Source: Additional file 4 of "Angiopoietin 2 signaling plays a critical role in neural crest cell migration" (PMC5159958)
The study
The authors image cranial neural crest cells and endothelial cells together in living quail embryos, kept as whole-embryo explant cultures, and test what the secreted factor angiopoietin 2 does in neural crest migration.

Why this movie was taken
It is part of the basic description of the two cell populations behind the ear region, with no angiopoietin 2 manipulation stated. The embryo is a Tg(Tie1:H2B-EYFP) quail, so endothelial cell nuclei are green. Neural crest nuclei are magenta (H2B-mCherry, introduced before migration). Single confocal view at the level of rhombomere 6 (R6), starting at about stage HH11. Labels in the first frame mark the neural tube (left) and OV, the otic vesicle (upper right); coloured arrows are labelled 'endothelial' and 'neural crest'. A grey sphere marks one tracked endothelial cell and the white line is its track. The methods give one z-stack every 8 min for time-lapses in general; no clock is printed. Scale bar 10 µm.

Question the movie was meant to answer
How does the tracked endothelial nucleus move and look over time in relation to the neural crest cells around it?

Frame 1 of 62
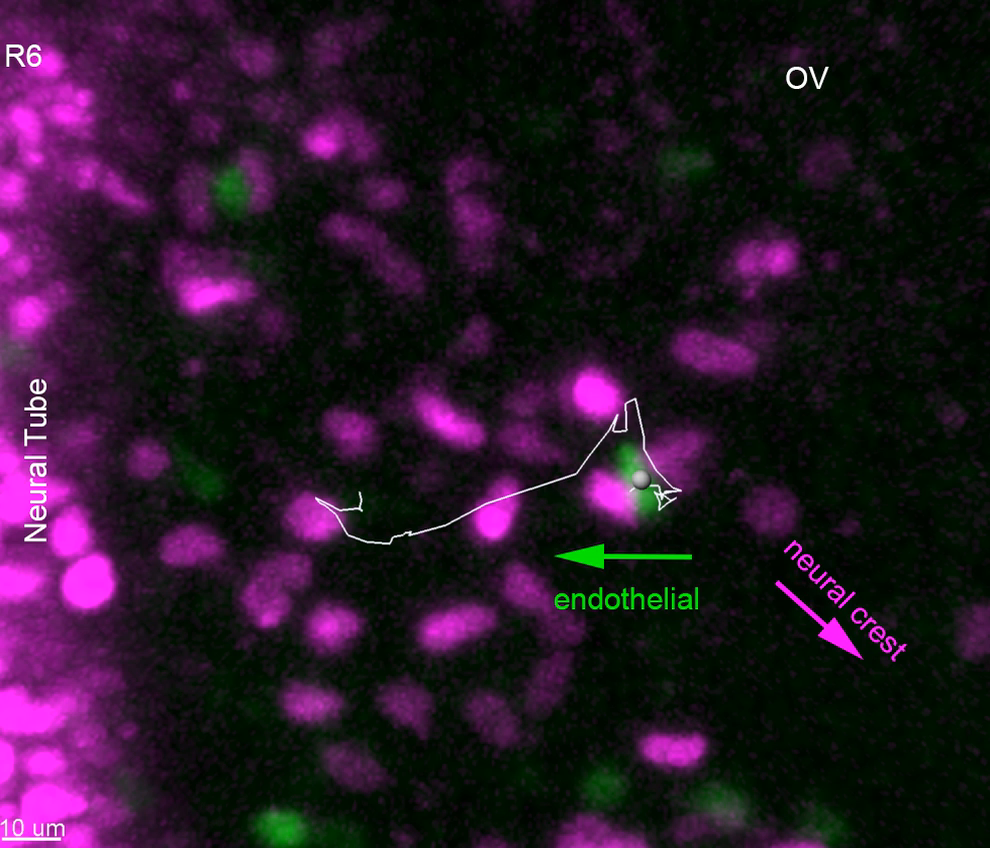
Two migratory populations share the mesenchyme behind the ear at R6. Neural crest cells, marked by H2B-mCherry, leave the dorsal neural tube by epithelial-to-mesenchymal transition; in birds the R6 crest forms a stream behind the otic vesicle that leads to the third and fourth branchial arches (PMC2405773). Endothelial cells, reported by Tie1-driven H2B-EYFP, come from mesoderm; in younger quail embryos their overall displacement is biased from lateral to medial, while individuals move at varied rates and switch direction (PMC2939056), and a vascular plexus later surrounds the neural tube (PMC4293145). The movie probes how one endothelial cell moves through the crest stream, and whether the two cell types impede, guide or simply pass one another.

The crest stream is already established: labelled nuclei crowd the neural tube, while separate, often elongated ones are spread through the mesenchyme beside it, as expected of individually migrating cells. Endothelial nuclei are few and scattered, with no continuous vessel evident. The tracked one lies well lateral to the tube, narrow (about 13 by 6 µm) and flanked closely by crest nuclei, so it may be squeezed between them, although depth overlap could exaggerate contact. Its pre-drawn track predicts local wandering, then a medial run of roughly 50 µm toward the neural tube, against the crest's outward direction. Nuclear labels hide protrusions, so direct membrane contact cannot be judged.

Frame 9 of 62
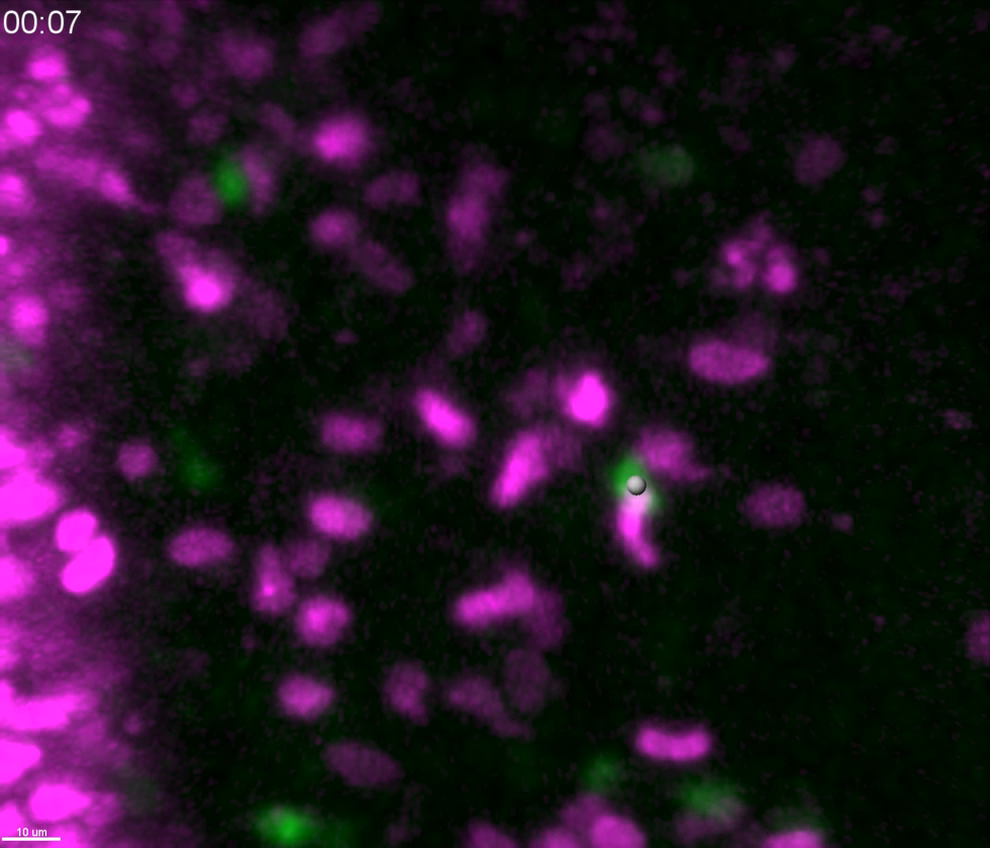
The crest cell beside the tracked endothelial cell changes abruptly, while the endothelial cell holds its place. The printed clock puts this change within a single 7-minute step. The crest nucleus goes from compact, on the endothelial cell's medial flank, to thin and bent at its posterior end, having moved about 6 µm posterolaterally, the direction expected of the stream. The bend could mean that the cell is slipping past and drawing its stiff nucleus through a narrow gap, or that the nucleus is starting to collapse. The endothelial nucleus shifts only about 1 µm and becomes shorter and broader (about 13 by 6 to 11 by 7 µm), perhaps because side pressure has eased, though the overlapping crest signal hides its posterior end and the two cells could be at different depths.

Crest cells do not move in lockstep: a nearby, more medial one advances about 8 µm anterolaterally. Near the otic vesicle, a lobed crest nucleus now appears as several small bodies, possibly apoptotic fragmentation.

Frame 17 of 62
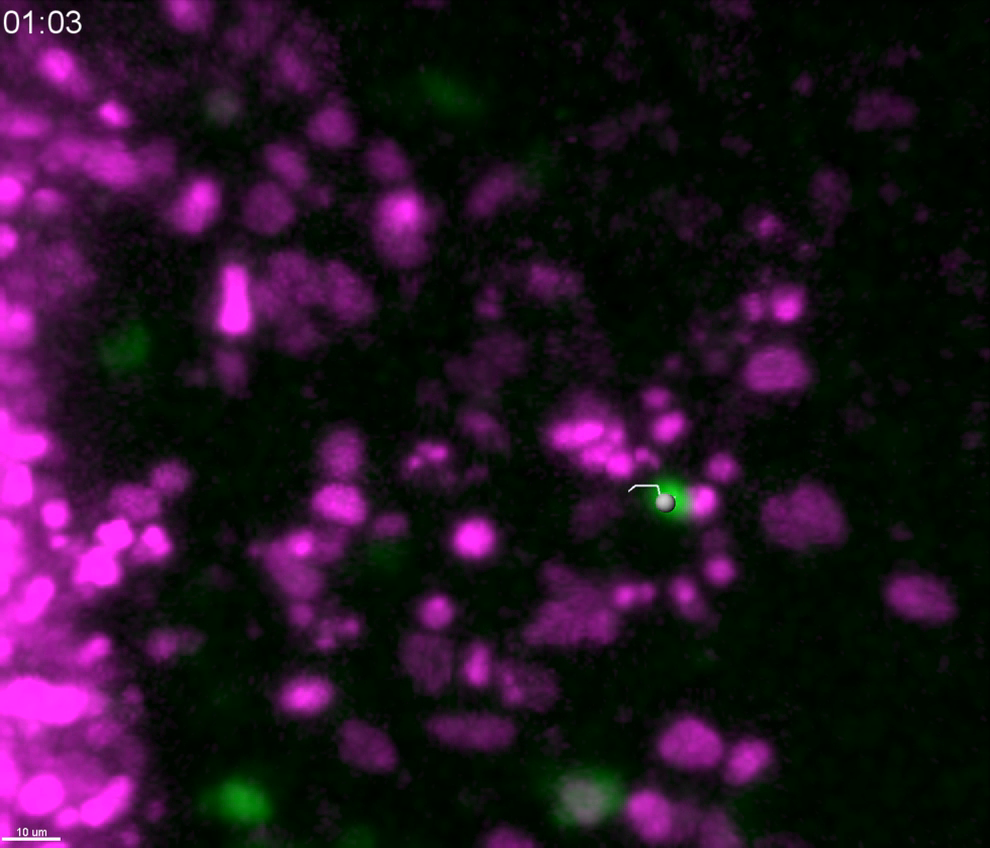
Crest cells around the tracked endothelial cell are breaking up, while the endothelial cell stays intact and barely moves. The bent crest nucleus at its posterior end separates into small bright bodies within about 20 minutes, so nuclear collapse now explains its bend better than squeezing. Crest nuclei just anteromedial to the endothelial cell, and others nearer the neural tube, also become clusters of unequal round bodies. Such condensed clusters fit apoptotic chromatin fragmentation better than mitosis, though no death marker is used; reporter overexpression, imaging stress or normal developmental death could be responsible.

The endothelial nucleus drifts about 6 µm, mostly laterally, in 56 minutes and becomes rounder, perhaps under less side pressure. A compact crest body now abuts it laterally, after crest signal had overlapped its posterior and then its anterior end between 00:07 and 00:35; engulfment cannot be judged from nuclear labels. Migration persists elsewhere: an intact crest nucleus farther lateral advances roughly 7 µm posterolaterally in the last 7-minute step, so the endothelial cell's slowness is not a general arrest.

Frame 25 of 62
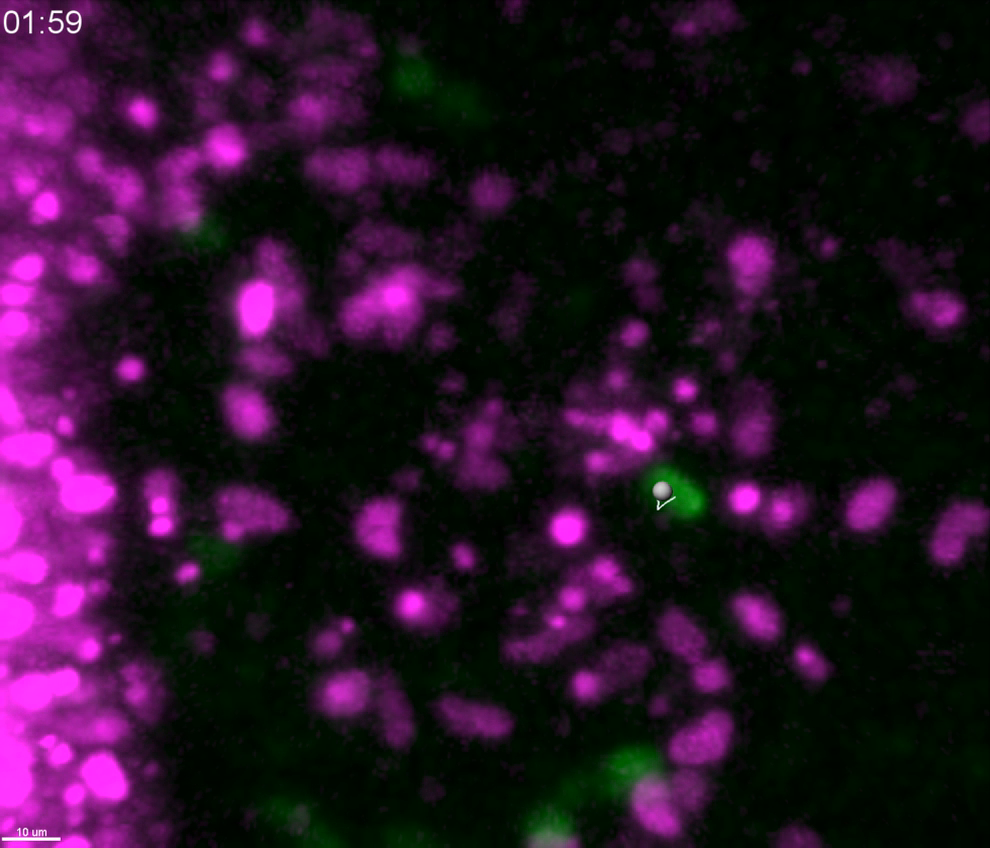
The tracked endothelial cell keeps its place and changes shape rather than migrating: its nucleus shifts about 1 µm net in 56 minutes. It stretches along the embryo's anteroposterior axis by 01:24 and turns into a broader oblique form by 01:52. Shifting contacts or its own cytoskeletal pulling could cause this. The compact crest body at its lateral side stays close until 01:38, then separates by several µm, which argues against stable engulfment. Crest fragments remain anteromedially.

This stasis is local. Another, fainter endothelial nucleus travels about 24 µm anteriorly beside the neural tube, with a roughly 10 µm burst between 01:03 and 01:10. Posteriorly, endothelial signal becomes a curved strand, perhaps cells aligning toward a vessel cord, though nuclear label cannot show junctions or a lumen.

Crest cells also move both ways: an intact one nearer the tube goes roughly 18 µm mainly medially, while far-lateral ones advance outward, so the stream is a bias rather than a one-way flow.

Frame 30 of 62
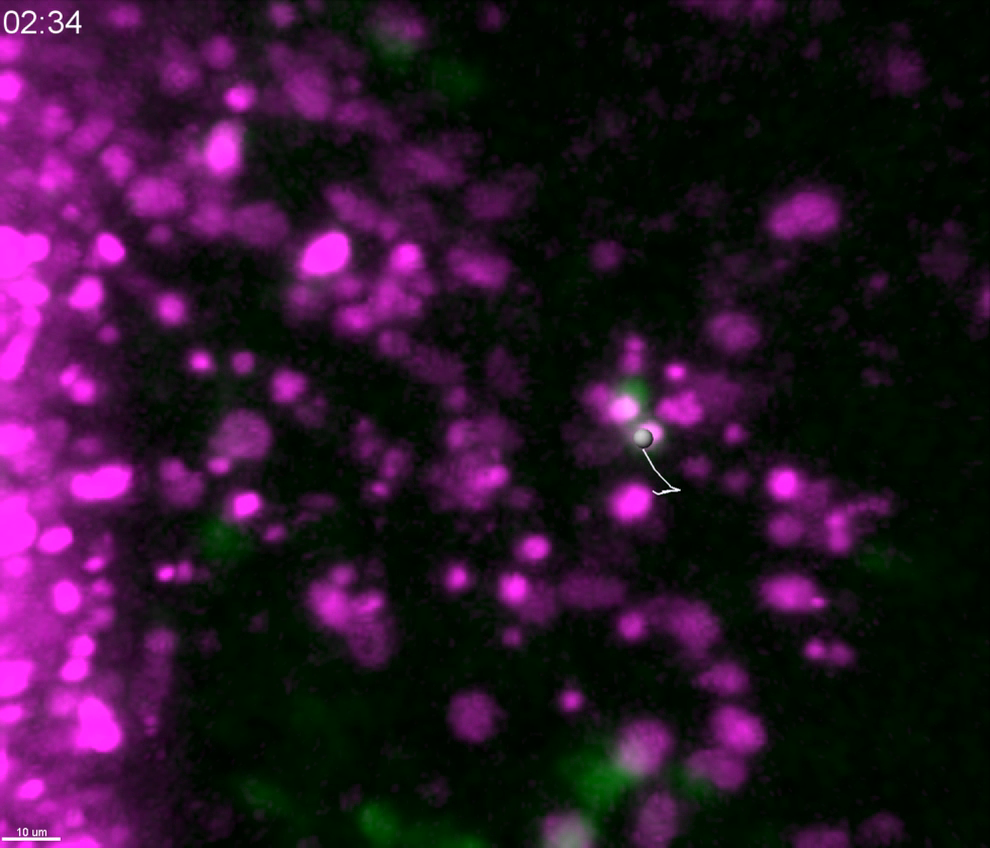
The tracked endothelial cell has started to migrate, heading anteromedially into the cluster of crest fragments. It stays put until about 02:06, then its nucleus travels roughly 10–15 µm over the next half hour, narrowing along its path by 02:20. That shape suggests the nucleus is being drawn forward through tight spaces, probably by cytoskeletal traction, though a protrusion cannot be seen.

By 02:34 at least two bright crest bodies coincide with the endothelial signal. Endothelial cells can take up apoptotic debris in other settings, so engulfment is possible, but overlap in depth would look the same. The debris stays clustered, so it does not stop the cell from entering. Whether it attracts the cell is unknown.

Crest movement continues: a compact bright nucleus nearer the tube advances about 15 µm anterolaterally, opposite to the endothelial cell's medial component. Another crest nucleus medially shrinks and apparently splits into small bodies, so probable cell death continues alongside migration.

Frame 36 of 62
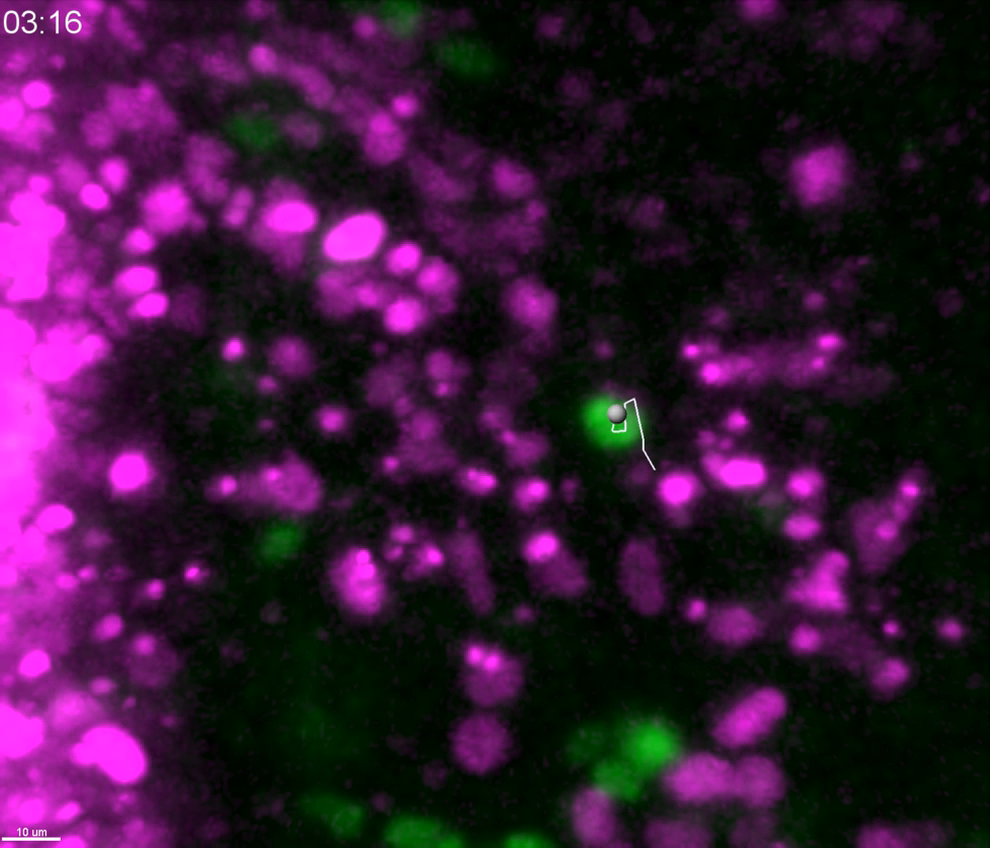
The tracked endothelial cell passes through the crest debris, then pauses just beyond it, on the side facing the neural tube. Its nucleus is still narrow at 02:41, with a crest body over its posterior end. By 02:48 the bright bodies lie lateral and posterior to it, so depth overlap or brief contact now explains the earlier coincidence better than engulfment. From 02:55 the nucleus wanders within about 5 µm and is round by 03:09, about 9–10 µm across, as if released from lateral squeezing. It also brightens by more than half between 03:02 and 03:16. Quail endothelial nuclei with this reporter shrink, brighten and slow when they divide (PMC2939056), so an approach to mitosis is possible, though better focus would also brighten it.

Some crest debris does not stay free: posteromedially, small bright bodies ride on a dim, intact crest nucleus from 02:55 to 03:16, so crest cells may be taking up fragments of their neighbours, unless the two merely overlap in depth.

Both populations stay motile. A crest nucleus slides about 11 µm off the posterior endothelial group, leaving it in place. The endothelial cell beside the tube moves roughly 10 µm laterally, mainly from 02:55 to 03:09, so endothelial cells share no common medial heading.

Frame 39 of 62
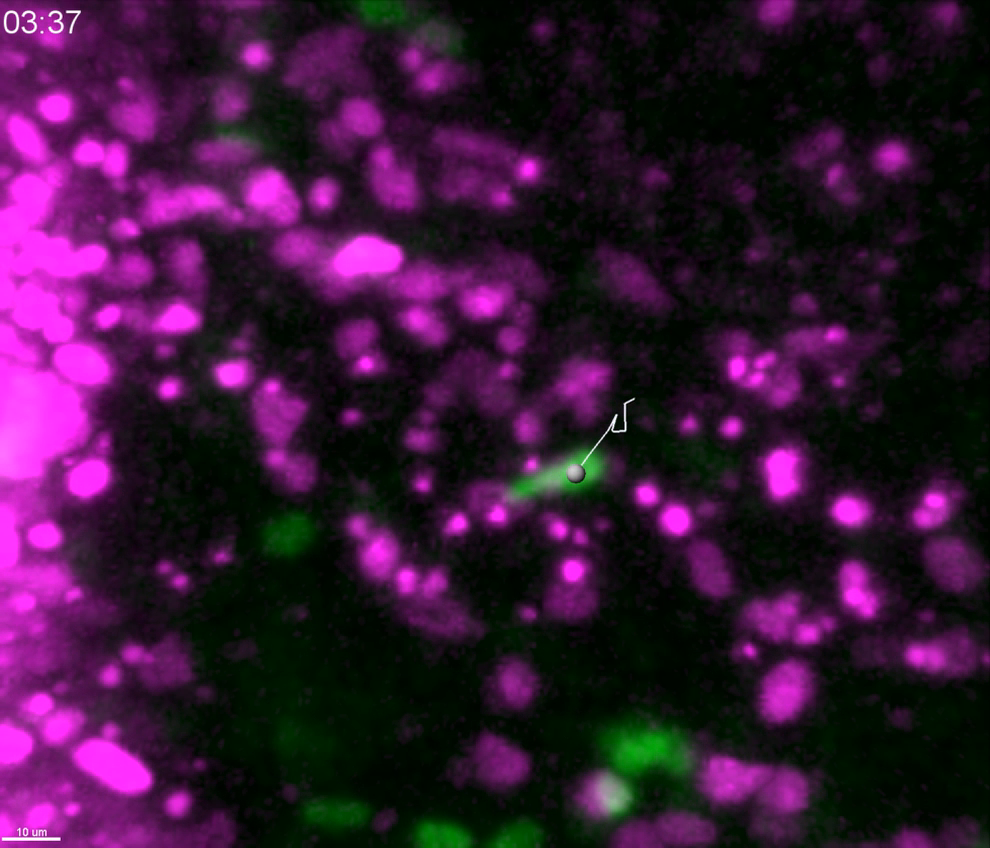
The tracked endothelial cell ends its pause and resumes migration, now posteromedially toward the neural tube. Its round nucleus first tapers toward the direction of travel by 03:23, then accelerates, moving about 13 µm in all with the largest step, over 6 µm, by 03:37. By then it is stretched to nearly 20 µm, with a narrow front and a fuller rear. In the last step the front advances roughly 9 µm and the rear about half that, so the nucleus is probably being pulled forward from the front, by actomyosin or the nuclear cytoskeletal linkage, into a confined space. Crest bodies flank its narrow tip, fitting a squeeze between them, although the overlapping signal could be from another depth.

The cell neither divides nor fragments after its round phase, and its nucleus stays bright while migrating, so the rounding was probably not mitosis.

Just posterior to it, what appears to be one crest nucleus moves about 12 µm laterally, so the two populations still pass in opposite directions. The endothelial cell beside the tube barely moves, so this burst is again individual.

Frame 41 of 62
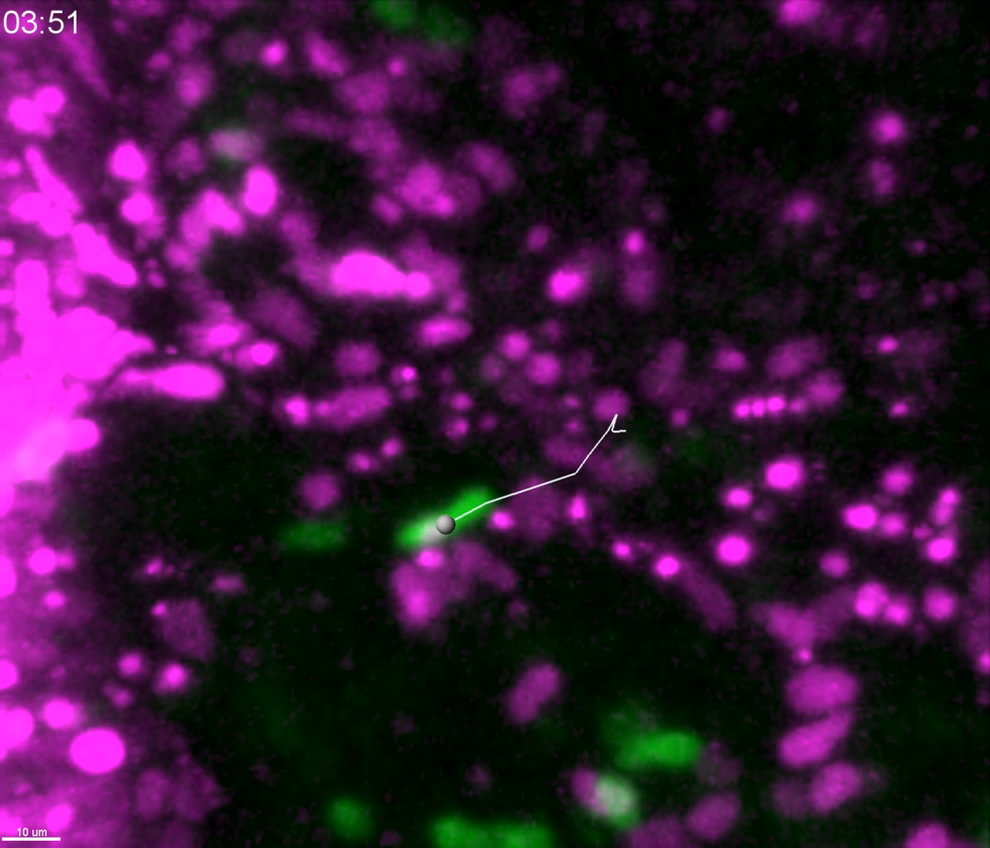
The tracked endothelial cell is at its fastest so far, its nucleus covering roughly 20 µm posteromedially in 14 minutes, with the longer step by 03:44. The nucleus that was narrow-fronted at 03:37 becomes blunt at the front and tapered behind, as if its bulk has been pulled through the gap between crest bodies. By 03:51 it is again nearly 20 µm long, so it is probably still under traction or confinement. Crest signal overlaps its front, but contact remains unproven.

It is closing on the endothelial cell beside the tube, which shifts about 4 µm laterally and flattens along the same line. The gap between their nuclei shrinks from about 33 to 10 µm, so attraction before vessel assembly is possible, though so is chance convergence.

Crest outflow continues: a nucleus with a bright trailing body moves at least 10 µm laterally past the approaching endothelial cell, and another bright nucleus appears to draw out from the tube edge, leaving a thin tail.

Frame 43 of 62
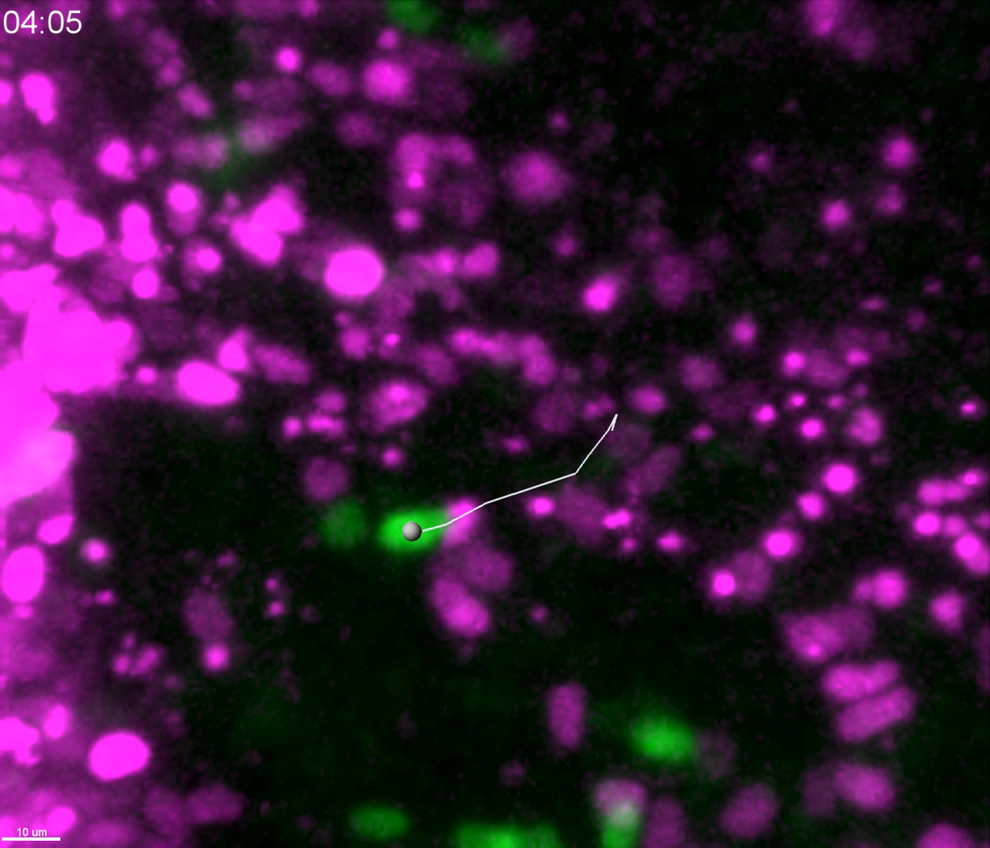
The tracked endothelial cell ends its dash and draws up beside the endothelial cell next to the tube. Its nucleus advances about 5 µm medially by 03:58, then slows to about 1 µm in the next step. Its front gains only about 3 µm while its rear comes in by roughly 8 µm, shortening it from nearly 20 to about 13 µm. This fits rear retraction, probably myosin-driven, or elastic recoil once traction or confinement eases.

Its neighbour moves about 5 µm laterally to meet it and changes from flat to rounder, leaving at most a 1–2 µm gap between the nuclei. Two cells closing on each other make attraction or adhesion before vessel assembly more plausible, but neither membrane contact nor a junction can be seen.

A crest body overlaps the tracked nucleus's front at 03:51 and a bright one its rear by 03:58; if they are the same body, the endothelial cell slid past it while going medially. The pair of crest nuclei just posterior also moves about 7 µm laterally, so the crest cells pass outward without accompanying it.

